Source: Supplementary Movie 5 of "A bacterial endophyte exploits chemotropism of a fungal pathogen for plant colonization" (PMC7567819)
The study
The authors study how the root-associated bacterium Rahnella aquatilis (isolate Ra36), the root-infecting fungus Fusarium oxysporum f. sp. lycopersici (Fol) and tomato roots interact, using microscopy, chemotaxis assays and plant infection tests.

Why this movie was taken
It belongs to an assay in which Ra36 and Fol are spotted together on a soft-agarose plate, on one side of a 5-mm gap from which the medium has been removed, with a tomato seedling on the other side. This movie is from the stage before the hyphae contact the root. Wild-type Ra36 carries a red fluorescent protein (RFP); the Fol strain in this assay carries GFP, but the movie is described as showing the RFP signal only. It is shown in grey with inverted contrast, so RFP signal (bacteria) is dark on a light background. Single panel, fluorescence stereomicroscope. 154 frames cover 1 min 16 s (about 0.5 s per frame); no clock is printed. Scale bar 100 µm.

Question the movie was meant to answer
Where are the bacteria relative to the fungal hyphae before root contact, and does their position change over time?

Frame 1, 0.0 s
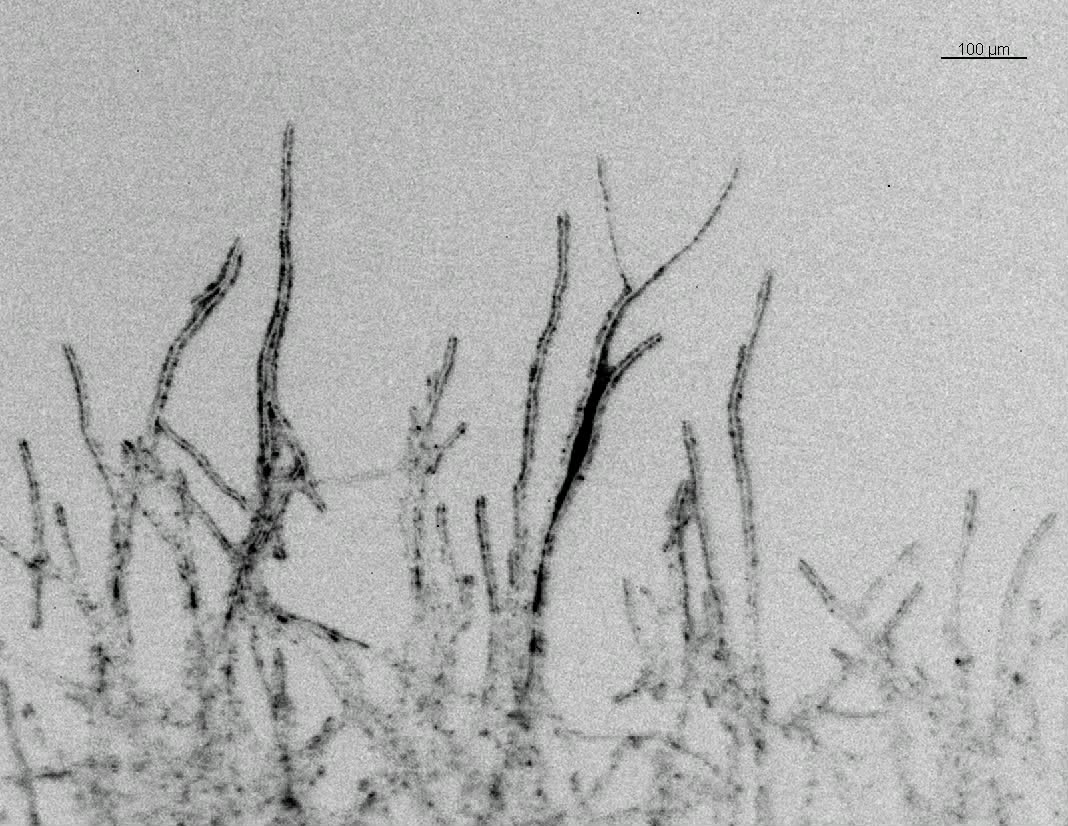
Two partners share this edge: Fol, whose hyphae extend at their tips into the medium-free gap toward the root, and Ra36, a motile bacterium. Open air cannot be swum through, but in other fungus-bacterium pairs the thin water film on a hypha serves as a "fungal highway" for flagellated cells. The movie asks whether Ra36 uses Fol this way before the root is touched. Hyphae lengthen by at most a few micrometres per minute in most filamentous fungi, so over 76 s any rapid displacement should come from bacteria rather than growth.

At the start, Ra36 already coats hyphae that project hundreds of micrometres beyond the mat. Because only RFP is shown, the bacteria themselves draw the fungus: many hyphae appear as two dark, beaded rows around a paler core, as expected if cells sit on the surface, not inside. Cells extend to the visible ends, though any bacterium-free tip beyond would be undetectable. The open gap lacks comparable signal. Coverage is uneven: the slender forked branches carry sparse cells, while a dense mass fills the stretch below a fork, probably where capillarity holds a thicker water film between adjoining hyphae. One still frame cannot tell swimming cells from attached ones.

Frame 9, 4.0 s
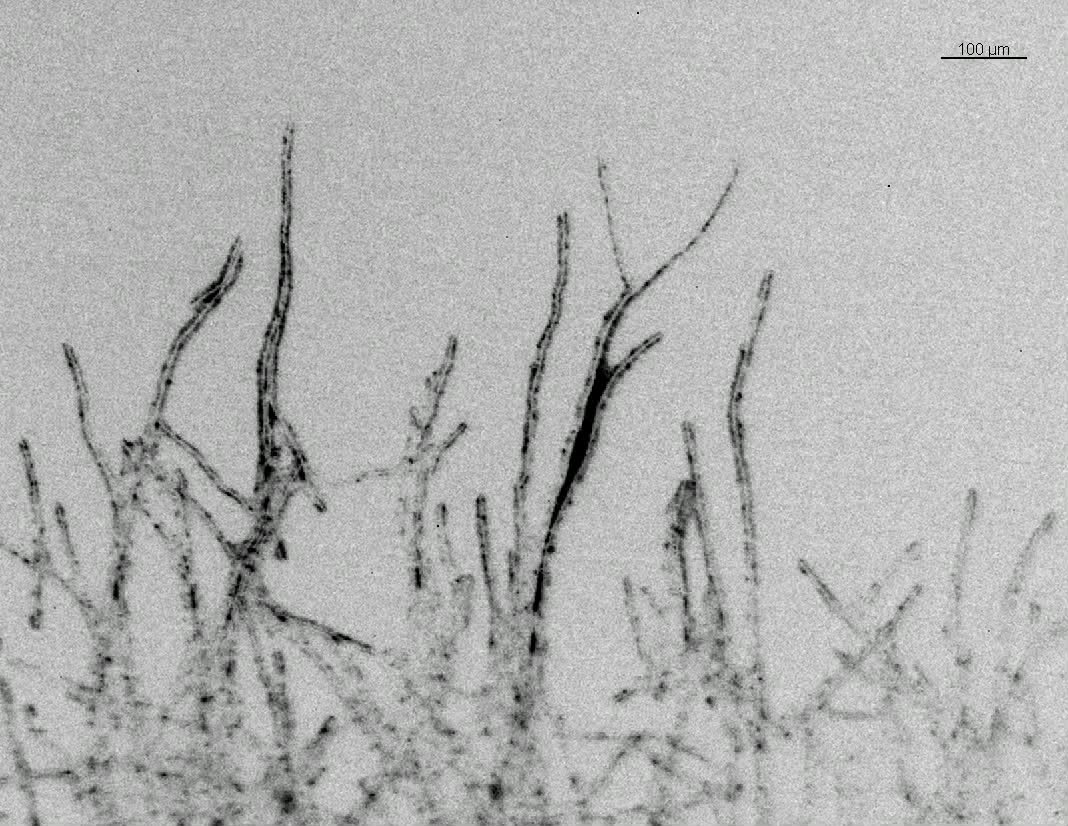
Ra36 is rearranging along a fungal scaffold that holds still, and it does so at different paces in different places. Over 4 s the hyphal tips and branch points stay put. In the tangled junction and the mat, the beaded pattern of cells is largely redrawn from one half-second to the next. On the leading stretches of the tall hypha and its neighbour, much of the pattern survives each half-second, so cells or small groups there creep or pause. Along the faint strand joining two neighbouring hyphae, a smooth trace breaks into separate spots, probably cells passing along it.

Passive jiggling would carry a bacterium only a micrometre or two in this time, so the fast reshuffling fits swimming in a surface water film better, though flow within the film could also carry cells. Where the pattern changes this quickly, cells pass several neighbours between frames and cannot be matched one by one. The dense mass below the fork keeps its outline, but its signal is saturated, so exchange inside it would not show. No cells visibly enter the open gap.

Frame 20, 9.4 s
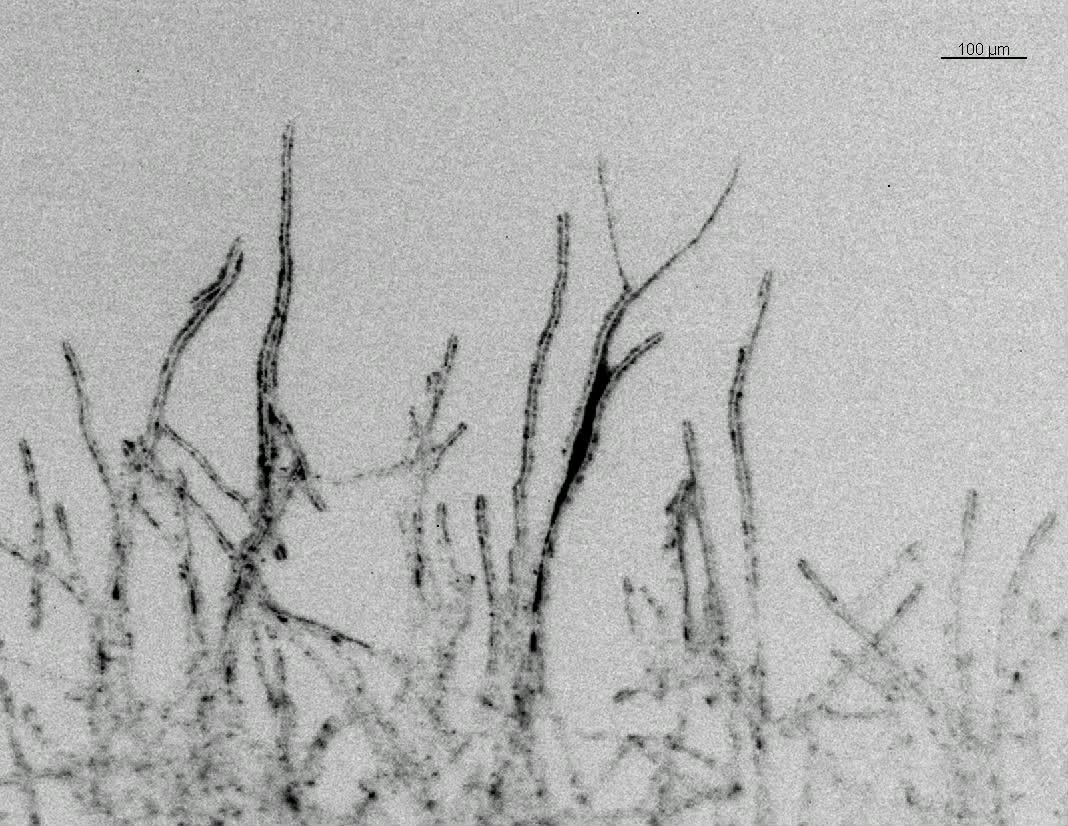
Ra36 moves slowly near the leading ends of Fol and quickly farther back. On the tall hypha, a compact spot that lay about 40-50 µm from the tip draws closer and is about 28 µm from it by 9.4 s, a pace of a few micrometres per second, slow for a free swimmer. On the next hyphae along, other spots near the ends barely shift. At the junction and in the mat the spots are respaced within a second. Cells near the ends are probably crowded, paused or loosely attached, while those behind swim.

Fol's tips and branch points stay where they were and the open gap gains no cells, so the colonised surface looks close to a steady state. The mass below the fork and several dark spots low on individual hyphae also stay in place. They may be attached or pooled where the water film is thicker, but a saturated pool could turn over unseen.

The linking strand switches between smooth and spotted, and from about 5.5 s one spot sits still near its base on the tall hypha while signal beyond it changes. Parked and passing cells therefore seem to share the strand.

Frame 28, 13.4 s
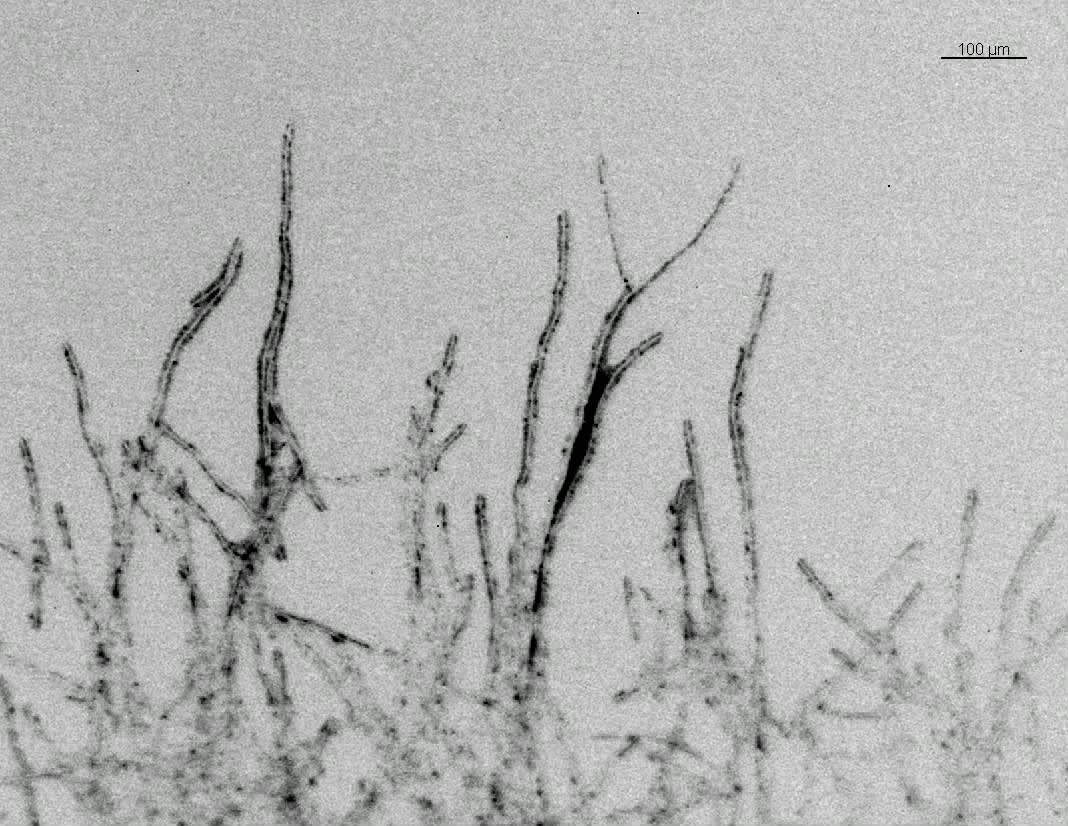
Ra36 keeps moving over a scaffold that stays still, and where hyphae meet, cells now collect for a few seconds. At the tangled junction, separate spots at 9.4 s give way by about 11.4 s to a denser patch where the oblique hypha joins the main strand. Its signal climbs by more than a third and is highest at 13.4 s. Cells arriving along converging hyphae probably slow or pool in the thicker water wedge between them, as proposed for the mass below the fork. The gain is local and neighbouring hyphae do not change with it, so it reads as cells arriving, although overlapping cells cannot be separated.

The cell clusters on the side branch just below this junction persist while spots around them shift, which strengthens the case for a held fraction beside a moving one. The spot near the end of the tall hypha has also stopped about 30 µm from the tip. The mass below the fork persists. Fol's tips do not measurably advance, and no Ra36 appears in the open gap, so the traffic is redistributing cells within the existing network rather than extending their reach.

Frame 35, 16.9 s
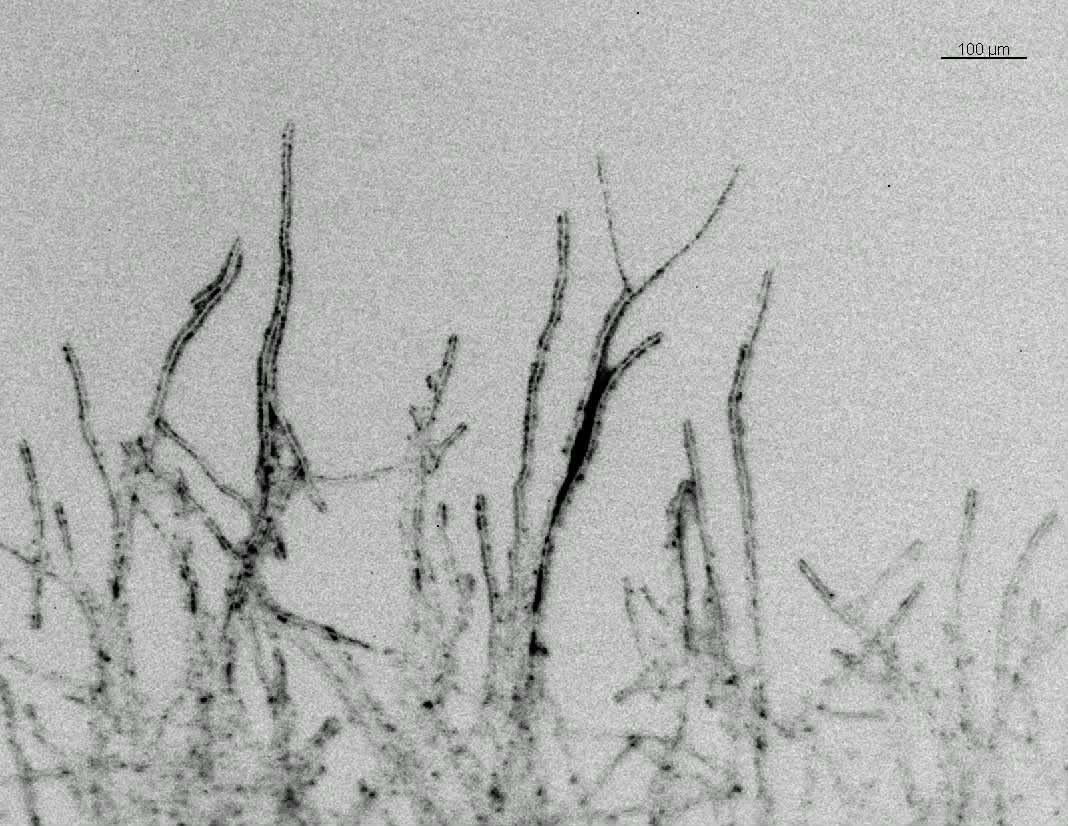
Ra36 cells that had pooled at the tangled junction spread out again, so this crossing holds them only briefly. The denser patch where the oblique hypha joins the main strand lasts to about 14.9 s, then loosens into separate spots by 16.4–16.9 s, returning close to its earlier level. That fits motile cells slowing in the water wedge and then leaving along the hyphae, although their exit routes cannot be followed.

On the linking strand, sparse enough to follow a spot for a moment, one moves about 20 µm toward the tall hypha between 13.4 and 15.4 s, roughly 9 µm per second, and then pauses about 30 µm from it. Such stop-and-go travel fits swimming cells better than passive drift, though a pulse of flow in the film could also carry them. Another spot stays near the far end, so cells on the same strand are not all moving together.

The side-branch clusters, the spot near the end of the tall hypha and the mass below the fork persist, so retention differs between sites. Fol's tips show no measurable growth, and no Ra36 enters the open gap.

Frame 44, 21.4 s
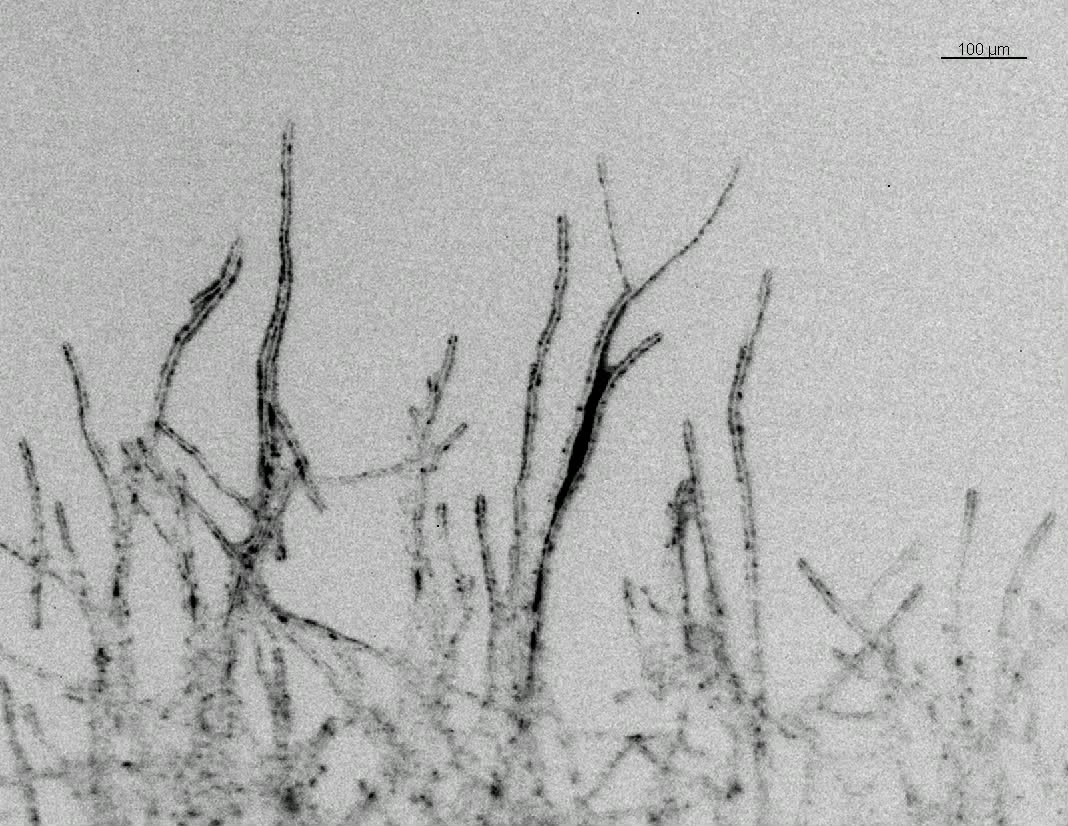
Ra36 empties part of one holding site while others nearby keep their cells. On the side branch below the tangled junction, the outer of the two clusters holds until about 19.9 s and then loses roughly a quarter of its signal by 21.4 s, while the inner cluster stays. Some cells there have probably let go or slid along the branch; neighbouring hyphae do not fade with it, so a loss of focus is unlikely. The earlier impression of firmly held cells therefore applies unevenly.

The dark wedge where a short branch leaves the tall hypha above the junction stays filled throughout. Capillary water in that narrow angle may hold a lasting pool, although a filled pool can still exchange cells unseen.

On the linking strand, a spot moves toward the tall hypha from about 19.9 s, at roughly 9 µm per second, the same direction as the one followed at 13.4–15.4 s. Near the end of the tall hypha a spot stays about 30 µm behind the tip. The mass below the fork persists. Fol's tips show no measurable growth, and Ra36 stays out of the open gap.

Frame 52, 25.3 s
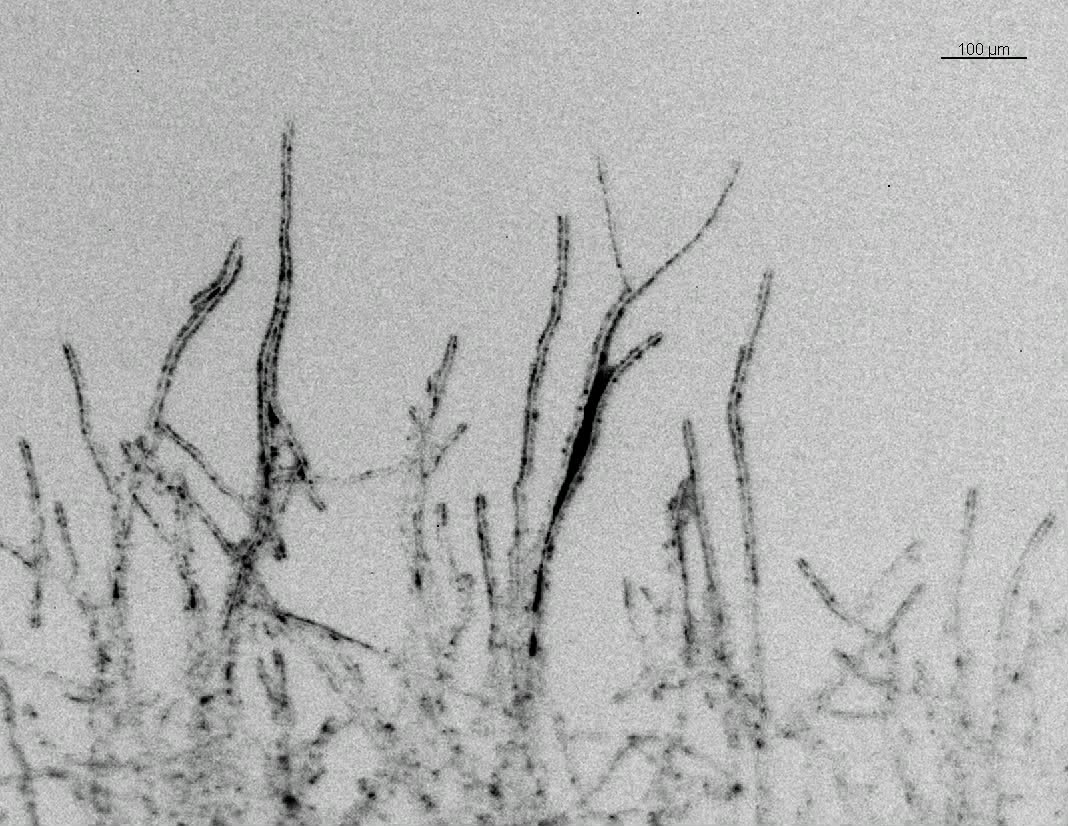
Ra36 keeps one angle of Fol filled while it drains and fills others. The wedge where the short branch leaves the tall hypha stays dark throughout, so it behaves as a lasting pool rather than one that empties and refills. Just below, the patch where the short branch meets the linking strand gains signal by about a tenth or more toward 25.3 s, so cells are collecting in that angle. They probably arrive by swimming or by flow in the adjoining film and slow where capillarity keeps the water deeper. The outer cluster on the side branch stays depleted and only begins to recover at the end.

The linking strand supplies a likely source. The spot moving toward the tall hypha continues inward until about 22.9 s, and from about 24.4 s another group of cells gathers in the middle of the strand. No cell can be followed into the pool, so the link between this travel and the filling is a guess.

The reservoir below the fork persists. Fol's tips show no measurable growth, and no Ra36 visibly enters the open gap.

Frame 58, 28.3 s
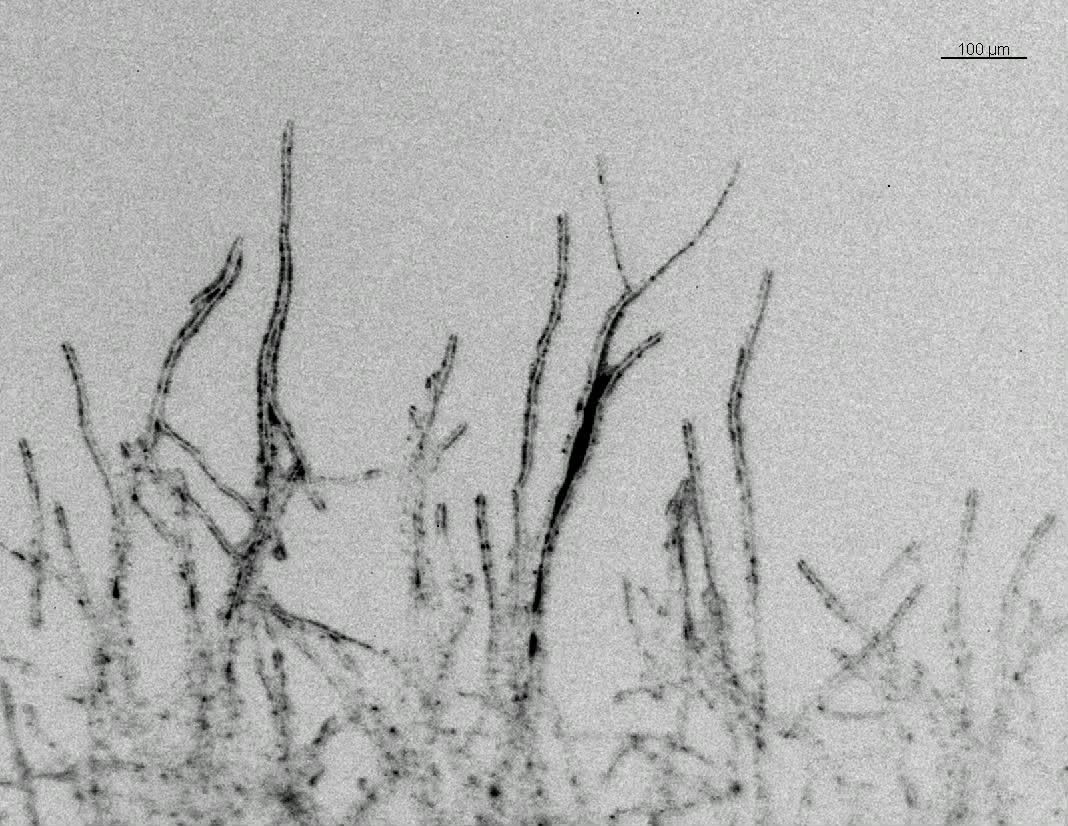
Ra36 keeps moving over Fol, and a second pool fills while the wedge above the tangled junction holds its cells. The patch where the short branch meets the linking strand grows more compact from about 26.8 s, so cells collect at that angle too, probably slowed in the deeper water between converging surfaces. The outer cluster on the side branch also regains its cells by about 27.3 s, so its loss was temporary. Spots along the main strand just below keep rearranging, which fits continued exchange with these pools.

On the linking strand a small group of cells sits about 85 µm from the pool for the whole interval, while the stretch beyond it fades from about 26.8 s. By 28.3 s the trace therefore ends at this group, short of the neighbouring hypha. The strand has two faint rows about 6 µm apart, like other hyphae here, so it is probably a sparsely occupied hypha whose far part has lost its cells for the moment. Nearby hyphae do not fade at the same time.

The reservoir below the fork persists, Fol's tips do not measurably advance, and the open gap stays free of visible Ra36.

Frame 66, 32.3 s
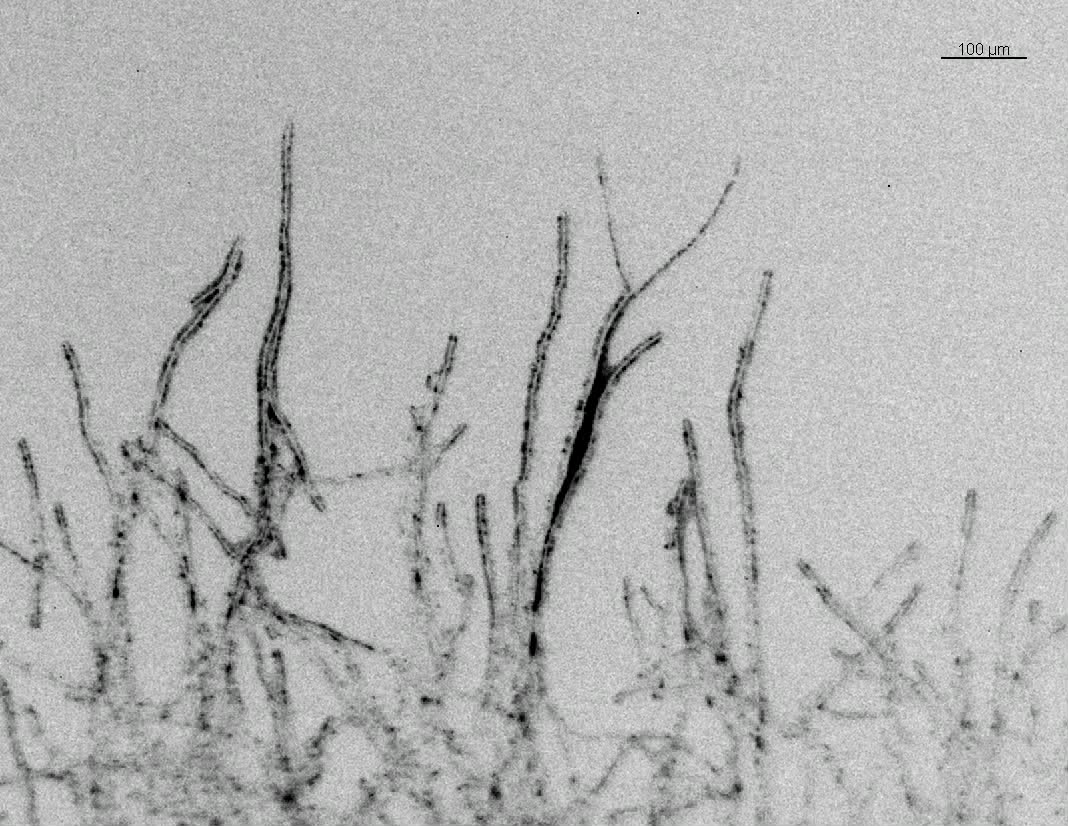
Ra36 now shows travel toward the neighbouring hypha on the linking strand. A spot about 50 µm from the pool at 29.3 s is about 70 µm from it by 31–32 s, moving at roughly 8 µm per second, and the strand is lined again to the neighbouring hypha by about 30.3 s. This is opposite to the direction followed earlier, so cells use the strand both ways. Swimming cells would do this readily; a flow in the film would have to have reversed. In another pair, Pseudomonas on Pythium hyphae, pulsing films do occasionally invert bacterial flow (PMC13637486), so that remains possible. Contact with the neighbour in depth is unproven.

The pool at the base of the strand thins slightly from about 30 s, while the wedge just above stays dark. At the tangled junction the patch where the oblique hypha joins the main strand drops to its lowest level at about 30 s and has largely recovered by 32.3 s. These sites therefore turn over separately.

The reservoir below the fork persists, Fol's tips do not measurably advance, and the open gap stays free of visible Ra36.

